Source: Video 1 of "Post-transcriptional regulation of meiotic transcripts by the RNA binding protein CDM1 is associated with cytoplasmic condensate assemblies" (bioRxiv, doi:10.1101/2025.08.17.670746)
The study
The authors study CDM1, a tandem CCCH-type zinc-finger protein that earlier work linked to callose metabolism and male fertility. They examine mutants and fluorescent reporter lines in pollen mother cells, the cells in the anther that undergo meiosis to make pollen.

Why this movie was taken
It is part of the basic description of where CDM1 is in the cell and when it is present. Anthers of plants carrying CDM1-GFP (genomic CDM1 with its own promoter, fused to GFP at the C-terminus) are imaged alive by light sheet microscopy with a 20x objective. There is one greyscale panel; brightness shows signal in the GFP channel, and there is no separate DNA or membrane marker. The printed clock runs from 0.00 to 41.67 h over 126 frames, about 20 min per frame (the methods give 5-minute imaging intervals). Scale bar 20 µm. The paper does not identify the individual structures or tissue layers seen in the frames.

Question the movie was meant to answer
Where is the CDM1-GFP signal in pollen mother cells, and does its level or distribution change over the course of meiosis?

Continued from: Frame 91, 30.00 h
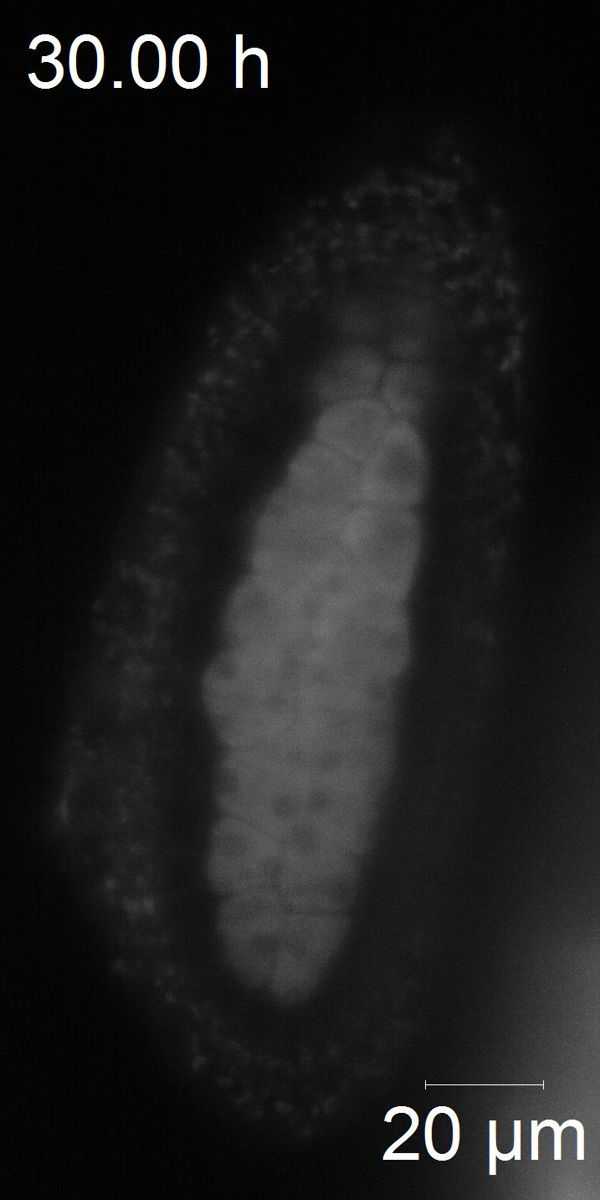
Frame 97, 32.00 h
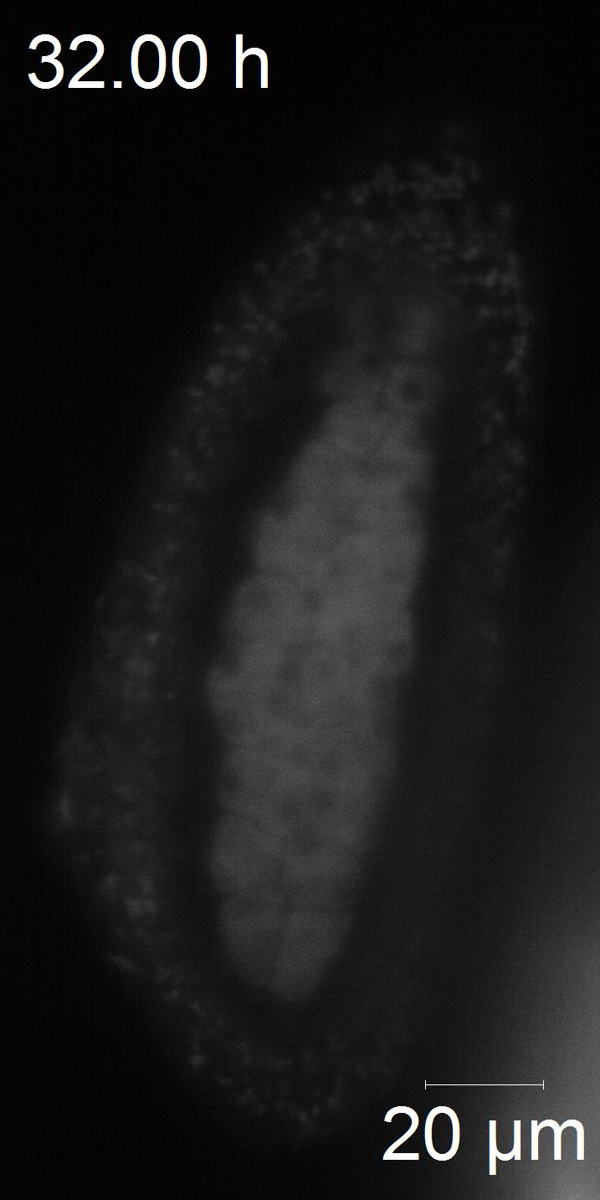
The pollen mother cells now complete the wave of nuclear re-formation, probably carrying the second division to the column's upper end. The broad nuclear gap near that end disappears by 30.34 h, and smaller round gaps excluding CDM1-GFP then spread through the middle and upper cells, many in close groups by 31.34–32.00 h. One cell just beyond the upper end likewise loses its gap at about 30.3 h and shows one again, inside a ring of cytoplasm, by 31.0 h. In the lower cells, gaps persist rather than vanishing again, which fits haploid nuclei of forming tetrads better than another brief interkinesis, although four nuclei cannot be assigned to one cell in a single plane.

The bright patch near the upper end evens out by about 31 h, while a broader one in the upper middle of the column stays about a third brighter than its surroundings through 32.00 h. It is diffuse, and no granules return. The column dims steadily while the wall plastids hold roughly constant. This favours protein turnover outpacing synthesis, but GFP may bleach faster than plastid pigment.

The column's edge becomes more notched from 30.67 h, perhaps as cytokinesis begins to furrow the cells, yet continuous new partitions are not resolved.

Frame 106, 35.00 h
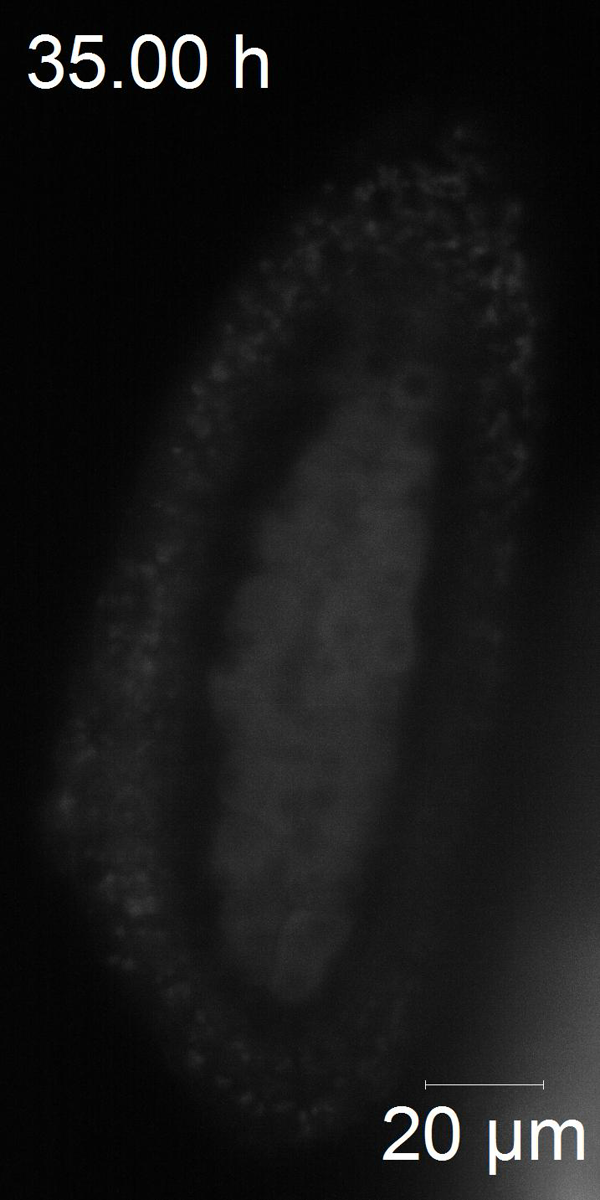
The meiotic cells are now losing CDM1-GFP quickly as they appear to finish meiosis. The diffuse signal above background roughly halves between 32.00 and 35.00 h, its steepest proportional loss so far, while the wall plastids dim only slightly, so weaker illumination is unlikely. Protein breakdown after synthesis stops would explain this, and dropping a meiotic regulator as microspores form would make sense, but GFP bleaching remains possible once new protein no longer replaces it. The lower cells, which divided first, stay dimmer than the middle ones but lose the same fraction, and the upper cells, which divided last, lose slightly more. The loss in this interval is therefore column-wide rather than following the order of division.

Small nuclear gaps persist without another round of disappearance, supporting haploid nuclei after meiosis II; a single gap also stays clear inside the ring of cytoplasm at the upper end. The diffuse bright patch in the upper middle of the column persists and dims along with its surroundings, without forming granules.

A broad, irregular dark area grows in mid-column, and a rounded cell outline emerges at the lower end from about 34 h. These could reflect cytokinesis and callose separating cells, but grouped nuclei or focus could contribute, and no four-part tetrad is resolved.

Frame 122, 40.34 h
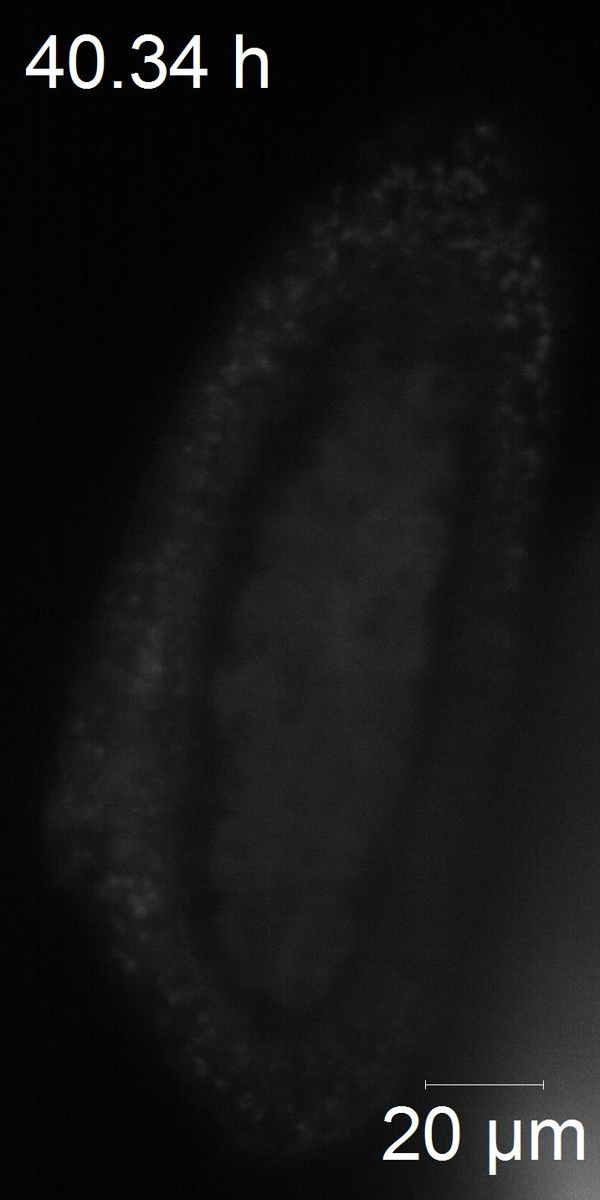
The meiotic products continue to lose CDM1-GFP, but more slowly, and approach the low level the column had near the start. The diffuse signal above background falls by roughly half again from 35.00 to 40.34 h, with no population of granules re-forming; a small bright spot beside a mid-column gap at about 38 h is brief. The lower cells end fainter than the middle and upper ones, a difference already set by about 30.7 h. This fits turnover of CDM1 once meiosis ends and synthesis stops. Bleaching could add to it, and a constant background would make the last part of the fall look slower.

Rounded lobes mark the column's edge throughout, probably individual meiocytes or tetrads held in callose, although callose is unlabelled and no internal partitions are resolved. Small nuclear gaps become harder to see as the surrounding CDM1 declines. The ring of cytoplasm at the upper end keeps its dark gap to about 38.7 h, blurs briefly near 39 h and shows the gap again from 39.67 h, so its nucleus stayed intact and focus shifted. Loss of contrast or focus therefore explains the fading elsewhere better than another nuclear breakdown. Separation of microspores is not visible.

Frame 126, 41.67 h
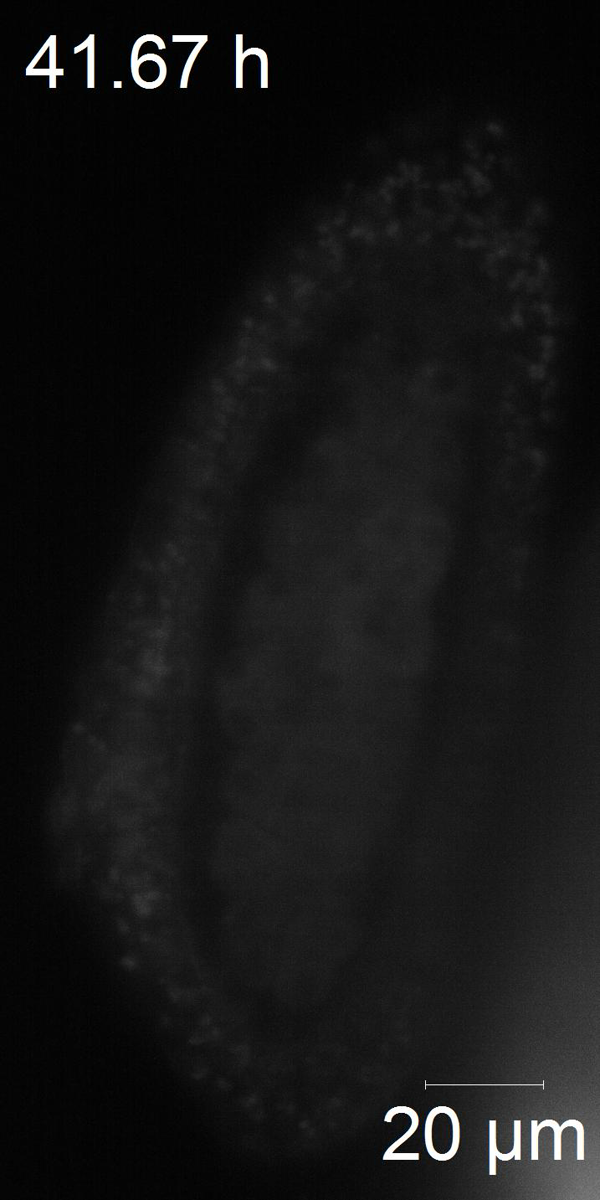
The meiotic products change little in this last interval: the column stays faint and diffuse, dims at most slightly, and forms no lasting granules, although a small spot beside a mid-column gap brightens briefly at 40.67–41.0 h. CDM1-GFP is settling at a low level, about a tenth of its peak above background and similar to that at roughly 2.7 h, rather than returning fully to its starting level. The residual signal may be remaining CDM1 or autofluorescence acquired as the cells develop. At the column's upper end, the ring of cytoplasm keeps its small dark gap throughout, and a few weak gaps remain in mid-column. This supports the view that the nuclei stayed intact and that the fading of others reflected lost contrast or focus. Separate tetrads or released microspores are still not resolved.

Over the whole movie, CDM1 rises in the cytoplasm of the meiocytes, enters granules during probable prophase, becomes largely diffuse before the nuclear envelopes break down, and declines as meiosis ends. Such timing would suit a temporary regulator of RNA, but neither RNA binding nor an effect on callose is tested here, and bleaching may exaggerate the decline.

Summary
Pollen mother cells form a column inside the anther wall and pass nearly together through meiosis. CDM1-GFP, driven by its own promoter, is barely detectable in them at 0 h, emerges by about 2 h and builds up in the cytoplasm. Granules become clear by about 6.7 h and are abundant from about 9 to 14 h, beside round nuclei that exclude most of the protein. From about 14.3 h the granules shrink while the diffuse pool stays high; a third of the granule signal is left at 16.67 h, and the last specks go as the nuclei break down.

The nuclear gaps vanish between about 25.3 and 27.0 h, probably through envelope breakdown ending prophase. Smaller gaps then open, disappear and reopen along the column, as expected of interkinesis, meiosis II and haploid nuclei by about 32 h. Diffuse CDM1-GFP declines through these divisions, halves between 32 and 35 h, and is about a tenth of its peak at 41.67 h. Protein turnover is likely, though bleaching may contribute. CDM1 probably acts as a temporary RNA regulator, but its function is not tested here.

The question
CDM1-GFP is mainly cytoplasmic in pollen mother cells and largely excluded from nuclei. Both its level and distribution change: near background at 0.00 h, diffuse with granules at 9.33 h, strong and mostly diffuse at 21.67 h, dimmer without granules at 32.00 h, and faint but above its starting level at 41.67 h. The movie answers clearly for cytoplasmic location, the rise and the granule cycle. It answers partly for meiotic stage, because nuclei are seen only as gaps. Counting back from breakdown with published durations [PMC6559805] would put granule growth near zygotene and fading in pachytene, if timing here was normal. It also answers partly for the final decline, which lacks a bleaching control. A single anther lobe cannot show how variable the timing is.

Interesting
1. CDM1 starts to leave its granules about 11 h before nuclei begin to break down. Over the first 3 h of loss, diffuse CDM1 falls by only about 4%, although it drifts down by about a quarter by 25 h. A prophase change in RNA partners or protein modification could release it. In other work P-body and stress-granule markers form meiocyte granules that last to the tetrad stage [PMC13284301], so CDM1 may leave bodies that themselves persist. I am confident of the order, not the cause. Imaging CDM1 with those markers and a chromosome-axis marker, plus phosphosite mutants, would test this.

2. Nuclear breakdown and later re-formation progress from the column's lower to upper end over about one to two hours, and upper cells also keep granules longest. A gradient of only about 4 minutes was reported in another locule [PMC7012603]. The order of brightening does not follow the wave, since the lowest cells came into view late yet divided first, probably because of depth. A developmental gradient or signalling through cytoplasmic channels could set the order, and slow growth under imaging could stretch it. I am fairly sure of the wave in this lobe. Whole-lobe volumes with a microtubule marker, and lines with altered channel closure, would test it.

3. Brighter, granule-free CDM1 patches appear around probable interkinesis (about 28–30 h), and one in the upper middle of the column then persists as the signal fades. CDM1 may gather with the organelle band or meiosis II condensates, but thicker or better-focused cytoplasm could do the same. Confidence is low. Co-imaging with mitochondrial, condensate and inert cytoplasmic markers would distinguish these.

